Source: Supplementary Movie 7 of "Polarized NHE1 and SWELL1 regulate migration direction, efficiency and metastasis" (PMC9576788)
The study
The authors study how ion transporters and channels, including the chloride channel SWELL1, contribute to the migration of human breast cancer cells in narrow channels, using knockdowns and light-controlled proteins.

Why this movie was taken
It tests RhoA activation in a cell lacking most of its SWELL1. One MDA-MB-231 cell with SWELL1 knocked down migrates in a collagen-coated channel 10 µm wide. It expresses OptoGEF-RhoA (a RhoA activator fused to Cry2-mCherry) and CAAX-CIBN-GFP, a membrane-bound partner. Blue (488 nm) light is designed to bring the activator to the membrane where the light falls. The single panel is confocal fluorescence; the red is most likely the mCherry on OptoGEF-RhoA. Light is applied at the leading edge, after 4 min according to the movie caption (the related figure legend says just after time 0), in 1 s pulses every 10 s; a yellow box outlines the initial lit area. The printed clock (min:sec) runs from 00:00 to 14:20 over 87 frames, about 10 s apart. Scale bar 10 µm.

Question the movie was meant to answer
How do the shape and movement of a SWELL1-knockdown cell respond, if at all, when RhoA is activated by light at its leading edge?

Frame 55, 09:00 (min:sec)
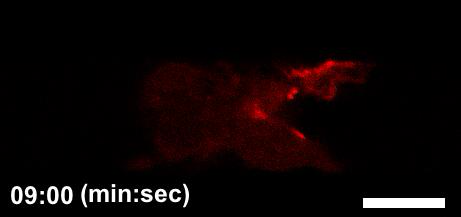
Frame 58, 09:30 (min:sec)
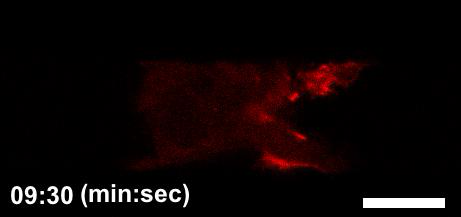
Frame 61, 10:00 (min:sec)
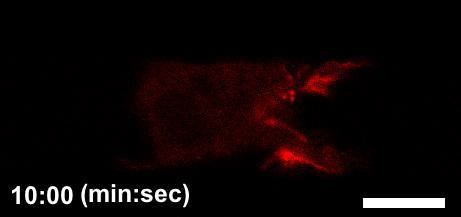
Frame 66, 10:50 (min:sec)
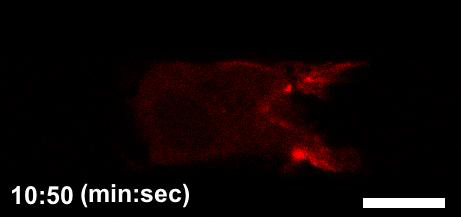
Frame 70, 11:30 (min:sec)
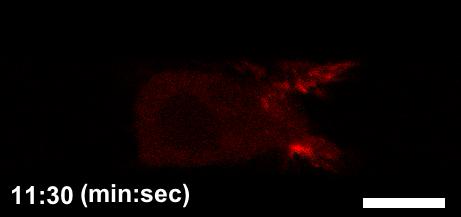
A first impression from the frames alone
A slow, delayed backward excursion of the rear that briefly overlaps with front retraction: an aborted reversal?. Seen: the main rear edge is farthest forward near 08:30. It then moves back by roughly 3 µm on one side until about 13:20, and by about 2 µm on the other until about 12:00. Between 10:50 and 12:10 the front lobes also give ground, a few µm on one wall and about 1 µm on the other. For over a minute both ends therefore move backward together, before the front refills and the rear edge advances again after 13:30. Earlier notes described small, separate rear changes, and the start-to-end totals hide this excursion. Inference: the knockdown cell may start the reversal programme late and weakly, then fail to sustain it. That differs from not responding at all. Residual SWELL1, another chloride route, or cytoplasm passively displaced rearward could explain it.

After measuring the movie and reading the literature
Backward rear shift without reversal in one cell
After light switched on a contraction signal at its front, one cell's rear edge slipped back 2–4 µm while both front lobes also gave ground, but its nucleus did not move backward during that overlap, so the cell was changing shape and coming off a side wall, not starting to crawl backward.

What cannot be said comes first. This is one cell and one episode; no second lit knockdown cell and no unlit one was available, and the movie has no myosin, adhesion, chloride or volume readout. The cause is therefore untested.

The first reader saw the edges correctly. After 08:30 the lower rear corner moves back 2.0 µm until about 12:00, and the upper one 3.8 µm until about 13:20. From 10:50 to about 12:10 the lower front lobe gives up 3.2 µm and the upper 1.2 µm, while the lower rear corner goes back another 1.6 µm. Signs hold at three thresholds. The overlap is in focus; 8:30–9:30 is not.

Calling it an aborted reversal is not supported. In a reversal the body moves. In the SWELL1-positive cell of Movie 6 the nucleus goes back 1.67 µm in about a minute and 3.61 µm in about three and a half. With the same tracker, the knockdown nucleus moves 0.31 µm forward during the overlap, and 0.67 µm across the channel toward the lower wall. As it does so, the upper side of the cell comes off its wall by 1–2 µm, and area falls from 293 to 271 µm² before recovering.

Several measurements pull the other way. Between 9:20 and 10:50 the nucleus drifts back 0.49 µm in all five templates. The cell centroid falls 1.2 µm in the overlap, which follows front loss. The nucleus cannot be followed around 8:20–9:10. Before any light the upper rear corner and lower front lobe already stepped back about 2 µm. An earlier upper-wall peel went with forward rear motion, so peeling does not set rear direction by itself. I put shape change with wall loss at about 65%, and a failed reversal at about 10%.

A smaller pattern was tested and narrowed. The activator brightens on the upper wall before 2 of 2 peels at mid-body and neck, but before 0 of 1 at the upper rear and 1 of 5 on the lower wall. The shift test gives p = 0.021 for the first two segments, uncorrected for six. It is a lead, not a rule, and comparison with the single SWELL1-positive cell cannot assign it to SWELL1.

The paper reports transient front retraction without reversal. Its montage skips this episode. The nearest opened work shows that recruiting the same GEF gives mixed retraction and protrusion in unconfined cells. What is left as new is one confined example.

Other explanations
1. Aborted reversal (first reader), about 10%. For: both ends go back together for about 80 s; nucleus −0.49 µm just before. Against: nucleus +0.31 µm in the overlap, where 1 of 1 control reversal gives −1.67 µm in about 1 min; the rear starts back before the second front retraction; front loss is unequal (−3.2 against −1.2 µm). A late, weak signalling start that never moves the body cannot be excluded.

2. Focus or tilt, about 10% for the whole event, perhaps half of the 8:30–9:30 part. For: blur and low nuclear contrast then. Against for the overlap: sharp edges, three thresholds agree. No z-stack to settle it.

3. Ordinary fluctuation of rear and lobes, about 15%. For: upper rear corner 2.0 µm and lower front lobe 1.8 µm backward steps before light. Against: lower rear corner only 0.5 µm before light; gaps above 0.6 µm only after light. No unlit knockdown movie.

4. Passive rearward cytoplasm flow: compatible with the best explanation. Projected area falls 293 to 271 µm² in the overlap, which does not show displacement, but one plane cannot decide.

Residual SWELL1 or another chloride route: cannot tell.

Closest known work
Nearest, opened: PMC12113259 (passages). Optogenetic ARHGEF11 (PDZ-RhoGEF, the same GEF) recruitment gives retraction, protrusion or mixed responses depending on GEF level. Same: the tool's GEF and mixed edge behaviour. Differs: no channel walls, no SWELL1 knockdown.

PMC9576788 (opened, source): same cell; front retraction without reversal; not the rear shift or peeling.
PMC10724141 (opened, passages): ARHGEF11/12 at spontaneous protrusion-retraction cycles in A431 cells; no light at a front, no channel.
PMC7710677 (opened, passages): GEF-H1 level tunes Rho contraction pulses and waves; different GEF, no walls.
PMC13279283 (opened, passages): local Rho activation triggers Rac and blebs at the opposite end; HL-60 cells.
PMC8595366 (listing only, not opened): strongly polarised cells in channels have a rear refractory to reversal cues.

Left as new: in 1 cell, rear shift and front loss without nuclear translocation, beside side-wall detachment. My searches were few and covered open PMC only.

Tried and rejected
- First nuclear track: jumps to the search edge in frames 51–55; those frames dropped. A check failed on a code error.
- First report compared movie 7 (templates) with movie 6 (threshold nucleus); now both use the same tracker.
- First report's statement that movie 6 has no stripes had not been measured; now measured.
- Rule that wall brightening precedes every peel: rejected; upper rear 0 of 1, lower wall 1 of 5.
- Centroid as a measure of translocation: drifts −1.2 µm with front loss; reported as evidence against, not used as the main test.
- Area as volume: rejected, one plane.
- Duplicate frames and bleaching (total 841 to 746): do not explain the shift.
- Rear spike to about 22 µm at frames 86–87: upper-corner wall loss.

